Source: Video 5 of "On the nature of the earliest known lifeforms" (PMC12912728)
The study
The authors turned a Gram-positive bacterium, Exiguobacterium strain-Molly, into a wall-less, lipid vesicle-like form (protoplasts, called EM-P). They grew it in half-strength tryptic soy broth with 7% Dead Sea Salt at 30 °C, chosen to resemble a salty early-Earth coast, and compared its shapes and life cycle with those of Archaean microfossils.

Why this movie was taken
It is one of several recordings of live EM-P cells that follow the life cycle. EM-P cells are much larger than the original bacterium, and can contain hollow intracellular vesicles of varying size and number. There is a single greyscale panel with no colour markers; it looks like phase contrast (bright halos around cells), although the caption does not name the method. No clock is printed and the frame interval, total duration and culture age are not stated. The file has 460 frames, of which only about 92 are distinct, so many are repeats. Scale bar (white, lower right) 5 µm according to the caption.

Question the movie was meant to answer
What, if anything, changes in the EM-P cells, their contents and their surroundings during the recording?

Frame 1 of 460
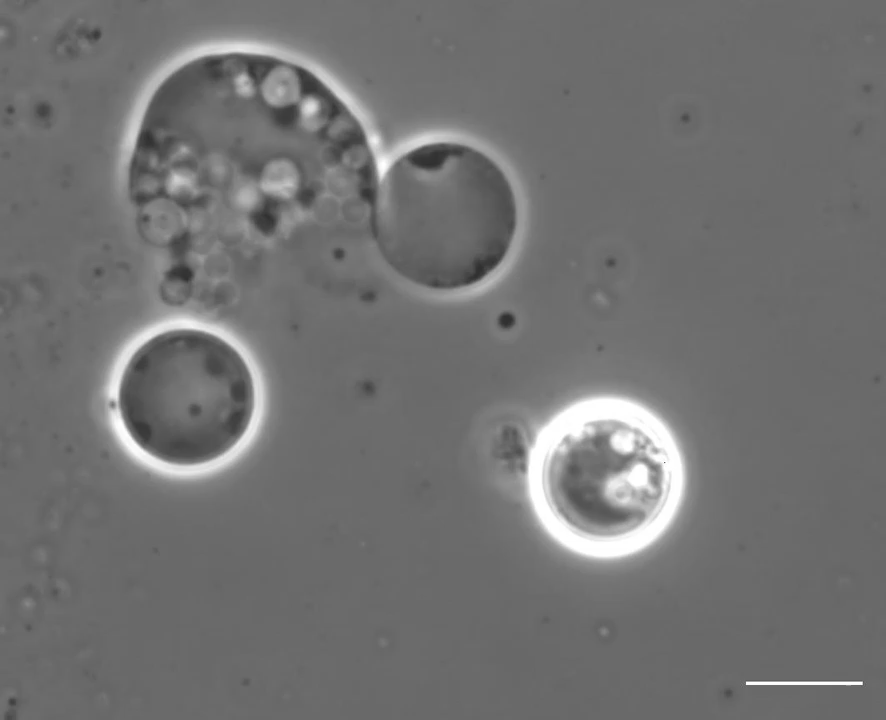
These are wall-less Exiguobacterium protoplasts (EM-P). With no peptidoglycan, a cell's shape depends on membrane tension, osmotic balance and whatever it contains, so most round up into spheres. In wall-less bacteria generally, growth and division can run without the normal division machinery: surplus membrane folds inward into vesicles, and offspring may form inside and escape when the parent membrane fails. The movie asks whether cells, contents or surroundings change in this way.

The four large cells appear to be in different states. The biggest, about 10 µm across, holds many vesicles and small dense bodies. Its membrane is smooth and taut over the dome but cannot be traced on the opposite side, where vesicles extend into the medium, so it has probably already opened and is releasing its contents; a membrane lying out of focus could look similar. Its spherical neighbour, pressed against it, and the separate sphere below, about 6 µm wide, look largely hollow, with dense patches against the membrane that are probably remaining cytoplasm around one large vesicle. The fourth cell has an intense halo and bright internal vesicles, suggesting a thicker, denser interior still sealed from the medium. Small particles scattered nearby may be earlier offspring or debris; one frame cannot distinguish them.

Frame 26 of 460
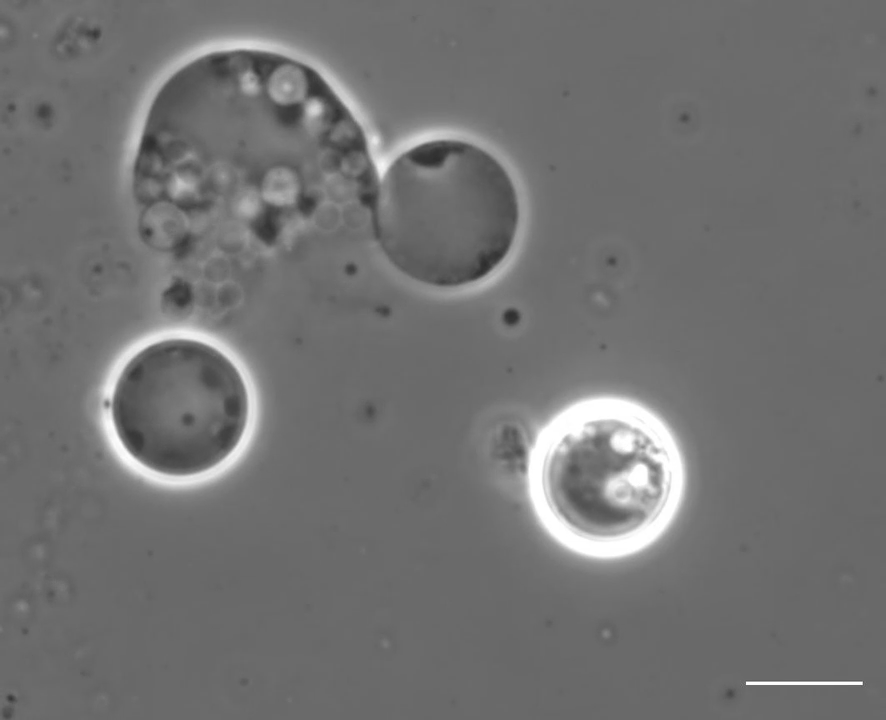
The largest protoplast is probably pushing fluid and vesicles out through the side where its membrane could not be traced, which strengthens the earlier reading that it has opened. Small particles just outside this side drift steadily away by about 0.6-1 µm, and the hollow sphere facing it moves about 0.5 µm the same way without changing size. More distant particles and the intensely haloed cell hardly move, so general drift of the medium is unlikely.

The likely driver is tension in the remaining membrane, which squeezes the contents as the dome retracts; its free flank has moved inward only slightly, so retraction remains tentative. Vesicles nearest the opening shift outward and stay intact. One outside it moves farther from the parent while its dense cap comes to lie across it, probably by rotation in the flow.

The other three cells show no rupture, division or new vesicles.

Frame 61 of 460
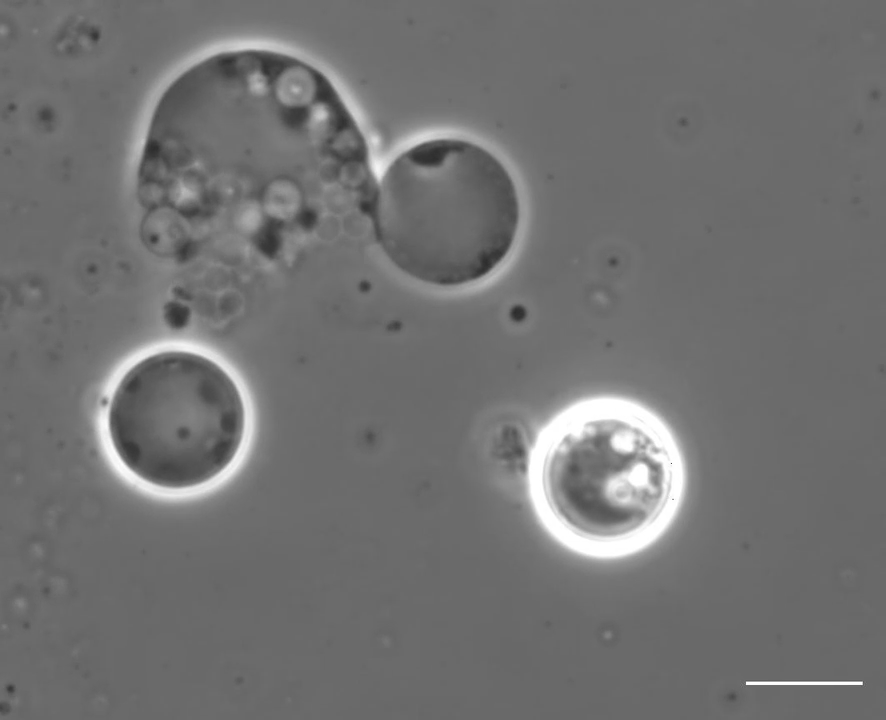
The opened protoplast probably keeps emptying slowly through its unsealed side, and its vesicles are losing optical contrast as they come out. The brightest vesicle at the opening now stands only about half as far above the medium in brightness as at the start, at a similar size, whereas one tucked under the crown has dimmed by less than a fifth. This gradient fits loss of the dense cytoplasm around the outer vesicles, or solute exchange across their membranes, better than a general change of focus.

The free flank moves inward by about 0.2-0.3 µm and the dome narrows, but the crown does not yet sink; it leans toward the attached sphere. Vesicles and dense bodies near the opening shift outward by roughly 0.3-0.6 µm. Outside, particles travel about 0.8-1.1 µm, others fan out sideways, and the facing hollow sphere is carried another 0.5 µm without changing size. Spreading that fades with distance fits outflow from the opening better than general drift.

The released vesicle with the dense cap now appears as a compact dark body with small pieces beside it, and its pale lumen is no longer visible. Further rotation could explain this, but the vesicle may have collapsed, so my earlier rotation reading is less secure. The attached sphere and the haloed cell do not visibly change.

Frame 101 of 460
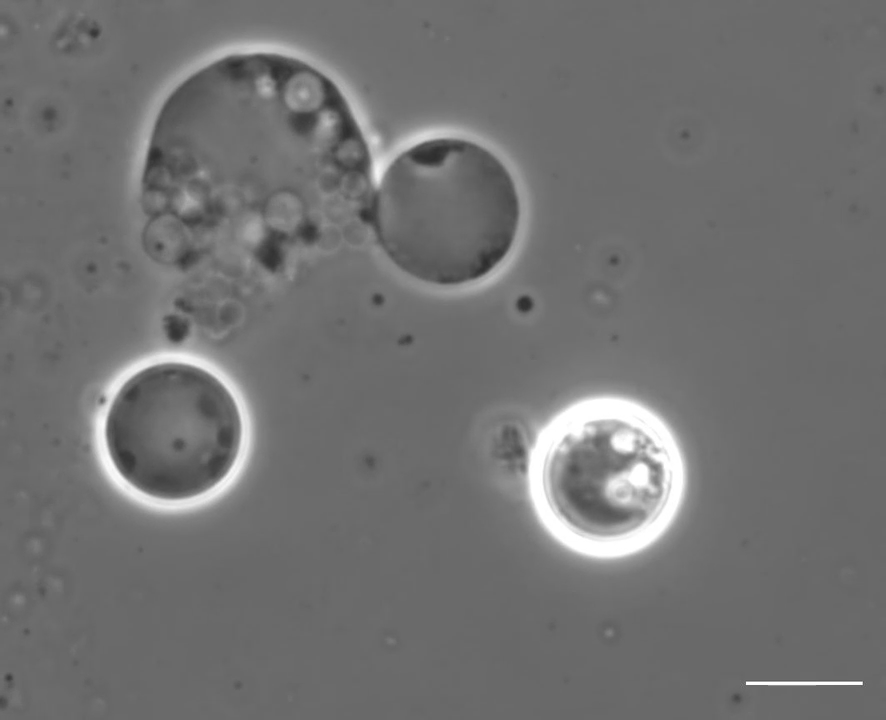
The opened protoplast is still slowly displacing material through its unsealed side, but its dome now appears to be travelling as well as shrinking. The crown moves about 0.2 µm toward the opening, and the free flank shifts inward by a similar amount while the opposite flank bulges slightly toward the fixed attached sphere. Some of the narrowing I reported may therefore be tilting or sliding, with the attachment acting as an anchor.

Vesicles along that flank slide about 0.4-0.5 µm, more than the membrane beside them, so the contents are probably flowing within the dome. Bodies near the opening move about 0.6 µm outward, and the facing hollow sphere another 0.5 µm. A particle beyond the attached sphere moves backward and sideways, probably in return flow through confined medium.

Several vesicles near the opening lose internal contrast, and the released clear ones look more crumpled; leakage or defocus could explain this. No vesicle visibly bursts, and the haloed cell stays unchanged.

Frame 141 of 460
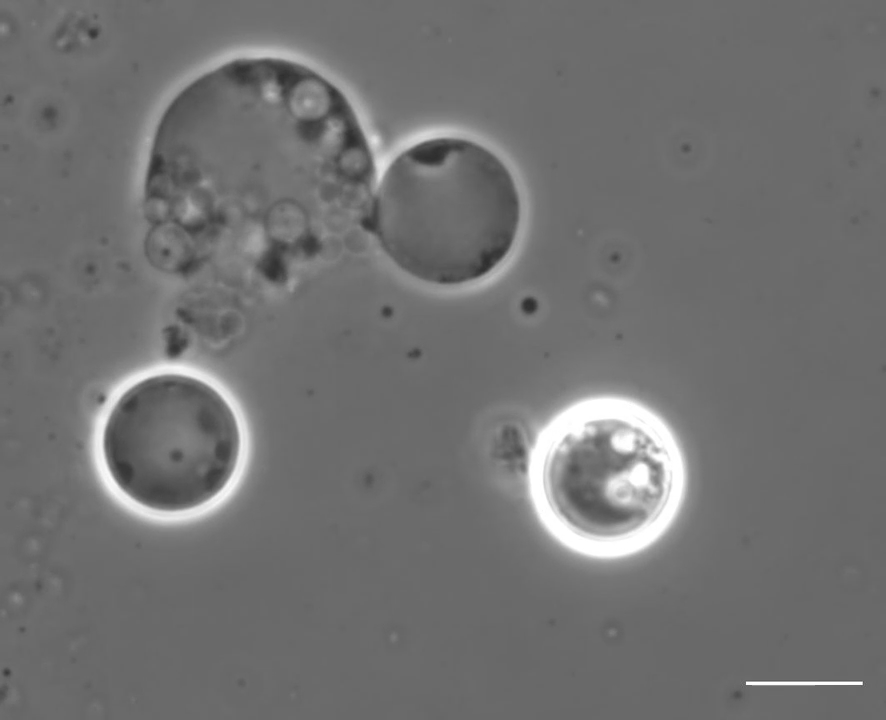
The opened protoplast is still emptying steadily, with its contents moving faster than its membrane. The crown again advances about 0.2 µm toward the opening, while vesicles beneath it and near the unsealed side move 0.3-0.5 µm. Dome width hardly changes, so this interval shows mostly sliding or tilting beside the attached sphere, with little new narrowing.

Material outside follows: the crumpled vesicles and facing hollow sphere move about 0.5 µm, and two particles about 0.7 µm obliquely away. The sphere keeps its size but turns slowly as it travels, by about 2-3° here and 12° since the start. Its dense patches turn together, so they are held in place in the cell while flow pushes unevenly on it. A speck beside it stays put, probably stuck to the glass, which weighs against bulk drift.

The released dark body becomes narrower and less regular, by rotation or deformation. Vesicles near the opening stay the same size but keep fading toward the brightness of the medium. A loss that is steady and strongest at the opening points to thinning of the dense cytoplasm around them, or to exchange of solutes, rather than defocus alone. The attached sphere and haloed cell remain unchanged.

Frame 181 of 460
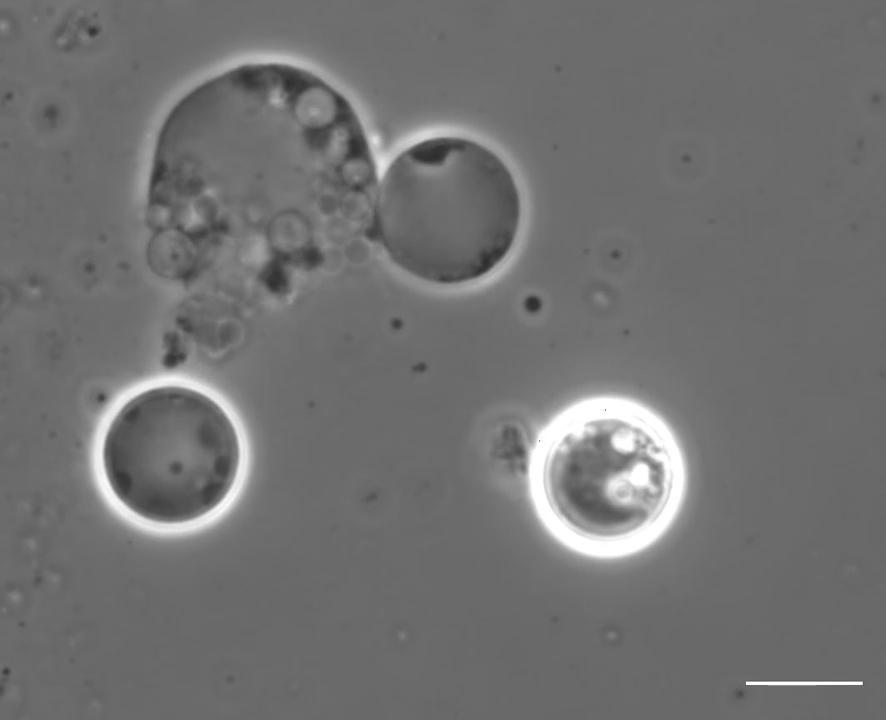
The opened protoplast continues to lose shape steadily. Its crown moves about 0.3 µm toward the unsealed side and the upper free flank moves slightly inward, while vesicles and dense bodies slide 0.4-0.5 µm, so the contents still flow past the membrane. The flank pressed against the attached sphere bulges slightly, again suggesting that this contact holds the dome back.

The crumpled vesicles, dark body and hollow sphere shift about 0.4-0.5 µm together, keeping their spacing. A faint particle roughly 10 µm from the opening moves about 0.7 µm the same way, faster than material at the opening itself. Outflow should fade with distance, so my earlier dismissal of drift was too firm: a local current in the medium may be drawing contents out, with the stationary specks and haloed cell stuck to the glass. Membrane tension could still contribute.

The released dark body now looks elongated and lobed, by rotation or deformation. The vesicle beneath the crown loses its inner ring but keeps its size, probably through defocus. No vesicle visibly bursts or divides.

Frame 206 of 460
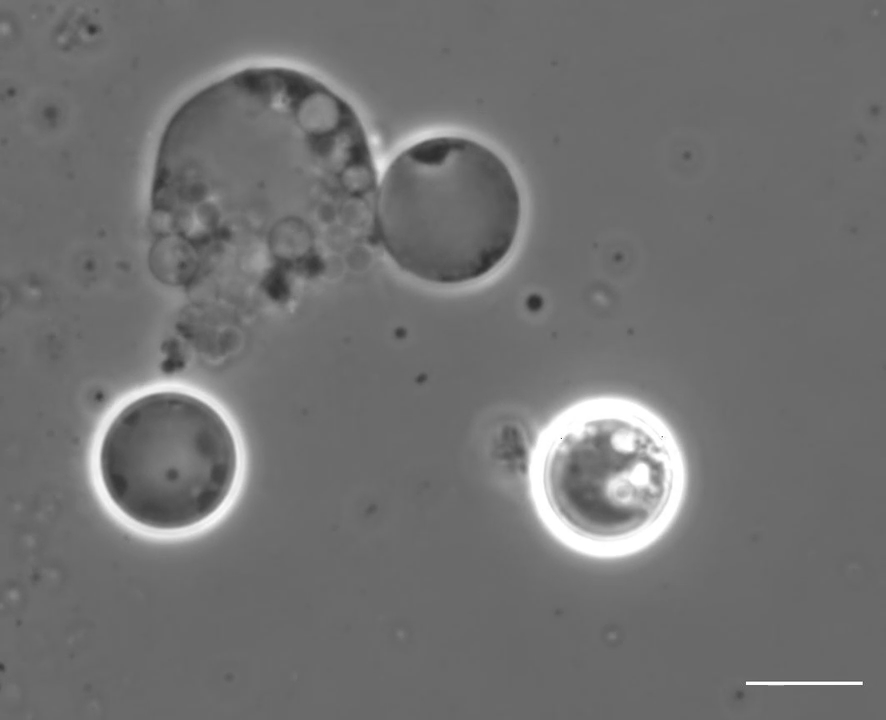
The opened protoplast keeps losing its contents at about the same pace, so whatever drives the loss has not run down. The crown advances about 0.2 µm and the free flank moves inward about 0.1-0.2 µm, while vesicles and dense bodies slide 0.3-0.35 µm toward the unsealed side, still slightly ahead of the membrane. The vesicles keep their sizes, and the cluster moves as a loosely connected mass, perhaps held together by membrane remnants or cytoplasm.

Outside, the hollow sphere moves about 0.3 µm without changing size and keeps turning as one body, now about 18° from its starting orientation. Small particles ahead of the opening travel 0.4-0.5 µm and spread to both sides, while those off to the side barely move or creep backward. This spreading path again favours outflow with return flow over broad drift. However, particles farther out still outpace the contents, so a local current in the medium remains possible.

The released dark body now resolves into bead-like lobes, probably by rotation or refocusing. The attached sphere and haloed cell remain unchanged.

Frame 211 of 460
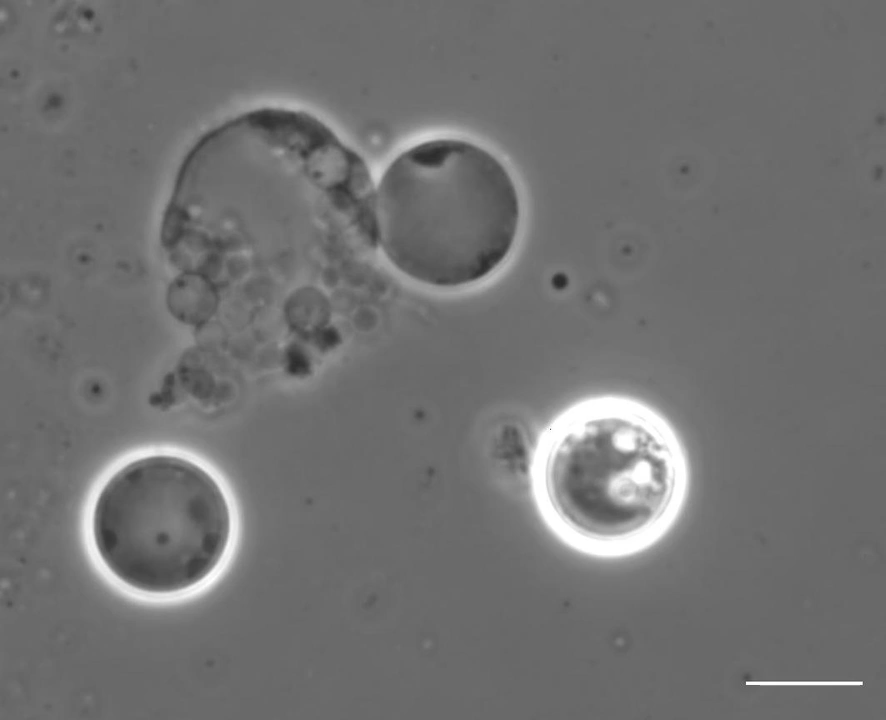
The opened protoplast has collapsed much further in this one step. Its crown sinks about 1.8 µm toward the opening and the free flank pulls inward, while vesicles and dense bodies move about 2-3 µm out and spread into the medium. The largest vesicle at the opening keeps its diameter of about 2 µm and others stay closed and round, so they are being expelled intact. The vesicle that was brightest at the start now looks slightly darker than the medium, as expected once the dense cytoplasm around it has gone. In Listeria L-forms, freshly released vesicles also typically show low phase contrast (PMC3368840).

The dome's large pale lumen is no closer to the medium than before, because it already nearly matched it; it was probably filled with medium-like fluid all along. What changes is the shell: its halo weakens and dense material forms a sharper rim, though focus could contribute.

The hollow sphere is carried about 2.8 µm, turning about 8° with its patches fixed in place, and particles ahead of the opening move nearly 4 µm, while those at the sides creep backward or sideways. This favours local outflow with return flow over a broad current. The attached sphere and haloed cell stay put, supporting anchorage at the contact.

Crown, sphere and particles all move roughly nine times farther than in the previous interval, in the same pattern. Such uniform scaling suggests a gap in recording, but a sudden loss of membrane resistance remains possible.

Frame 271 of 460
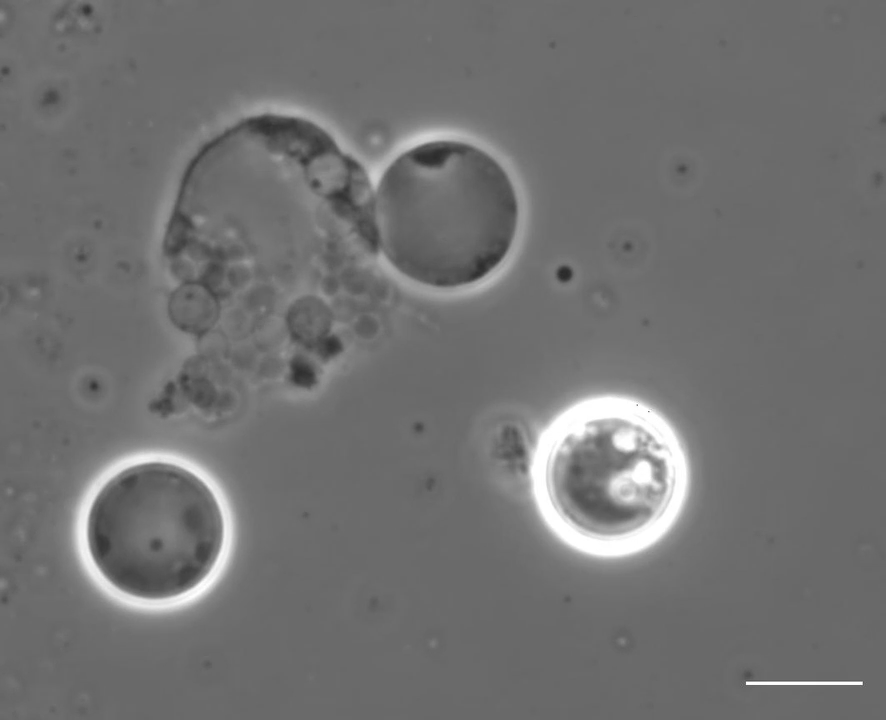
The opened protoplast has gone back to slow, steady emptying. Its crown sinks about 0.3 µm, the upper free flank flattens slightly, and vesicles and dense bodies slide about 0.4-0.55 µm outward without changing size. The preceding large step therefore now looks more like a gap in recording; a sudden membrane failure that settled unseen is still possible.

Per frame, the contents and the hollow sphere, carried about 0.4 µm, now move at roughly half their speed before the jump. The driving tension has probably weakened as membrane retracted, so my earlier remark that it had not run down no longer holds. Particles ahead of the opening still move 0.5-0.6 µm away while one beyond the attached sphere creeps backward about 0.35 µm, as expected for outflow with return flow.

A dark grain in a large vesicle at the opening changes position, probably by Brownian motion in a fluid lumen, which fits a vesicle that is still sealed. The attached sphere and haloed cell do not visibly change, and no vesicle bursts or divides.

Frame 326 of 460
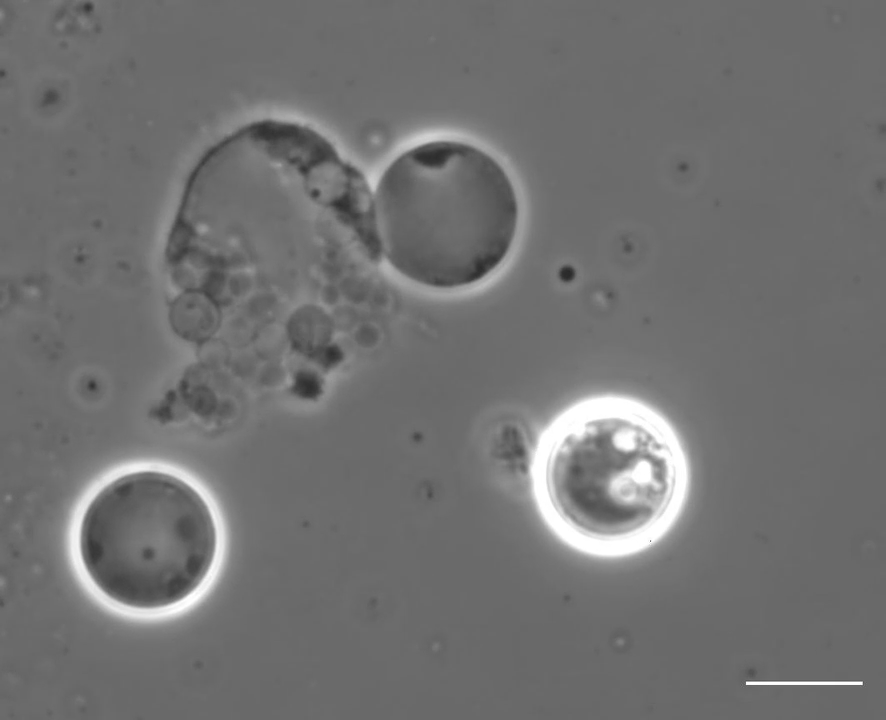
The opened protoplast keeps slumping toward its opening, and its membrane now appears to leave material behind. Along the retreating upper free flank, faint beads stay in the medium just outside the shell, where the membrane had recently been. They are probably thin membrane tethers stuck to the glass, drawn out as the flank peels away.

The crown sinks about 0.25 µm and the free flank edges inward by 0.1-0.2 µm, while vesicles beneath the crown and at the opening slide 0.35-0.4 µm, so the contents still flow past the membrane. They keep the lower pace per frame reached after the jump; weaker driving or a different recording interval could explain that. The hollow sphere is carried about 0.5 µm.

Ahead of the opening, particles move up to about 0.4 µm outward or to either side, while one beyond the attached sphere hardly moves, consistent with a spreading outflow. One dense body at the mass's leading edge moves about 0.5 µm, more than its neighbours, suggesting loose connection.

Grains in the large vesicle at the opening keep shifting without a consistent direction, supporting a fluid, probably sealed lumen. The attached sphere and haloed cell do not change, and no vesicle bursts or divides.

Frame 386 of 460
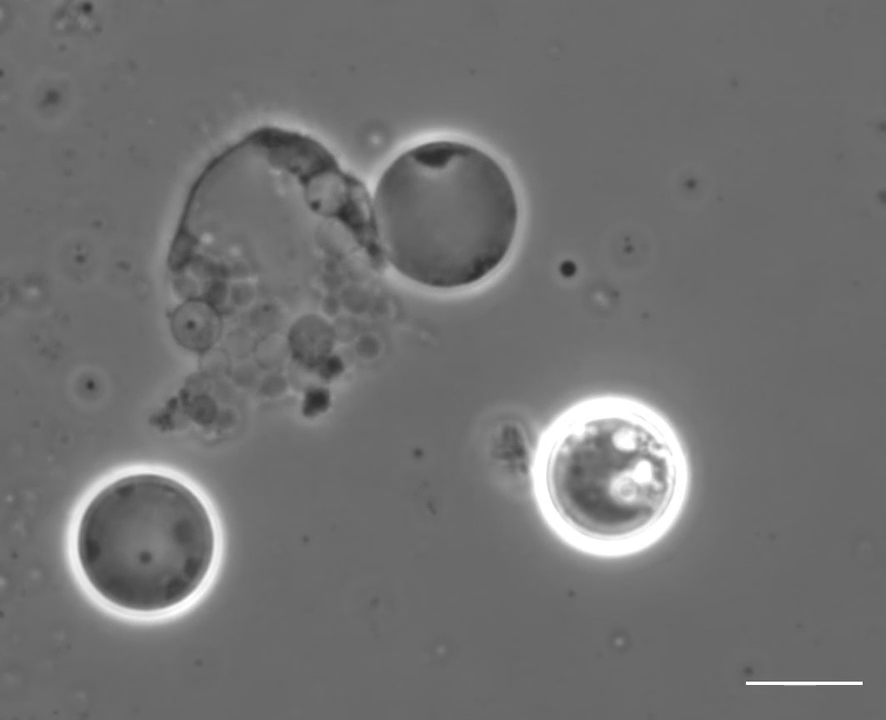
The opened protoplast keeps slumping toward its opening and its dome loses more roundness, while a row of faint beads and short streaks becomes clear outside the receding upper flank. These look like membrane tethers left on the glass as the shell retreats. Their pull could help straighten the flank and oppose its rounding up, alongside loss of internal pressure.

The crown sinks about 0.3 µm. Vesicles near the opening and beneath the crown slide 0.4-0.5 µm without changing size. The leading dense body moves about 0.7 µm, turns and separates further from the dense body behind it, so the mass is loosening at its edge.

The hollow sphere moves less than 0.2 µm, less than the contents, so it no longer simply follows them; it may be dragging on the glass. Particles ahead of the opening travel 0.5-0.7 µm. One defocused particle well beyond the attached sphere drifts as far in roughly the same direction, but most others out there barely move, so it is weak evidence for a broader current.

A grain in the large vesicle wanders toward its centre, consistent with a fluid lumen. The attached sphere and haloed cell remain unchanged.

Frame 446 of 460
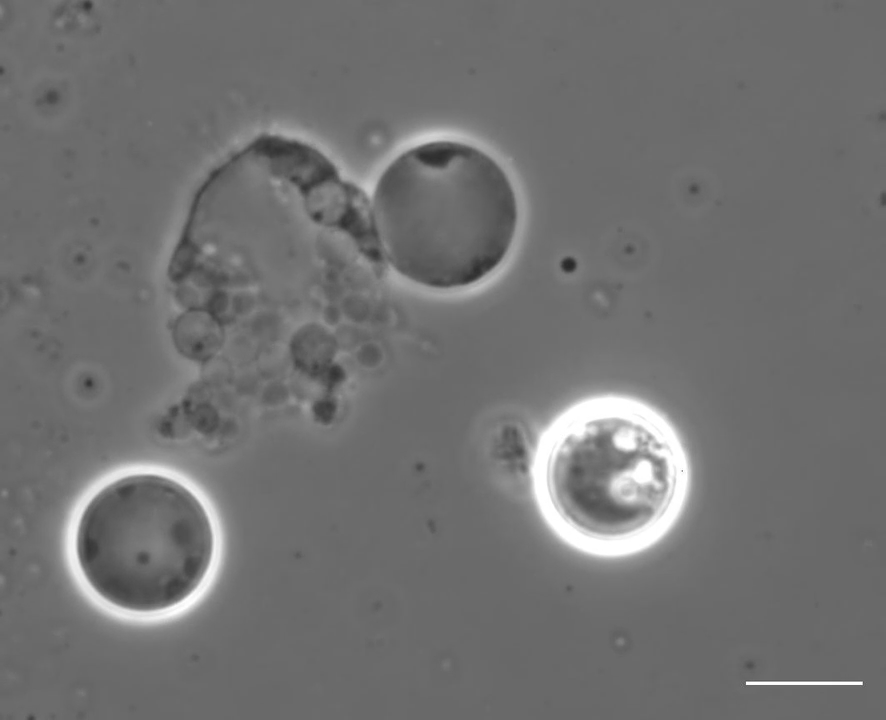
The remnant of the opened protoplast now slides more as one body than it empties. The crown sinks about 0.4 µm, and vesicles beneath it and near the opening move about the same 0.4 µm, so the contents no longer outrun the membrane. Large vesicles keep their outlines.

Behind the crown, the beads and radial streaks stay fixed to within about 0.05 µm while the membrane draws away from them. That is how tethers adhering to the glass would behave. The crown becomes more pointed and the upper free flank flattens into a nearly straight edge, which fits a slack shell with little internal pressure held back at a few attachment points.

The leading dense body swings about 0.5 µm outward and sideways but stays beside the dense body behind it. It is therefore probably still tethered by membrane or cytoplasm, which weakens my earlier reading that the mass is loosening there.

The hollow sphere has almost stopped, and released material closes on it by about 0.3 µm; it is probably held by the glass. Particles ahead of the remnant still travel 0.6-0.75 µm, while one beyond the attached sphere creeps backward, as expected if the remnant pushes or draws fluid locally.

The grain in the large vesicle wanders from its centre toward its wall, as in a fluid lumen. The attached sphere and haloed cell do not change, and no vesicle bursts or divides.

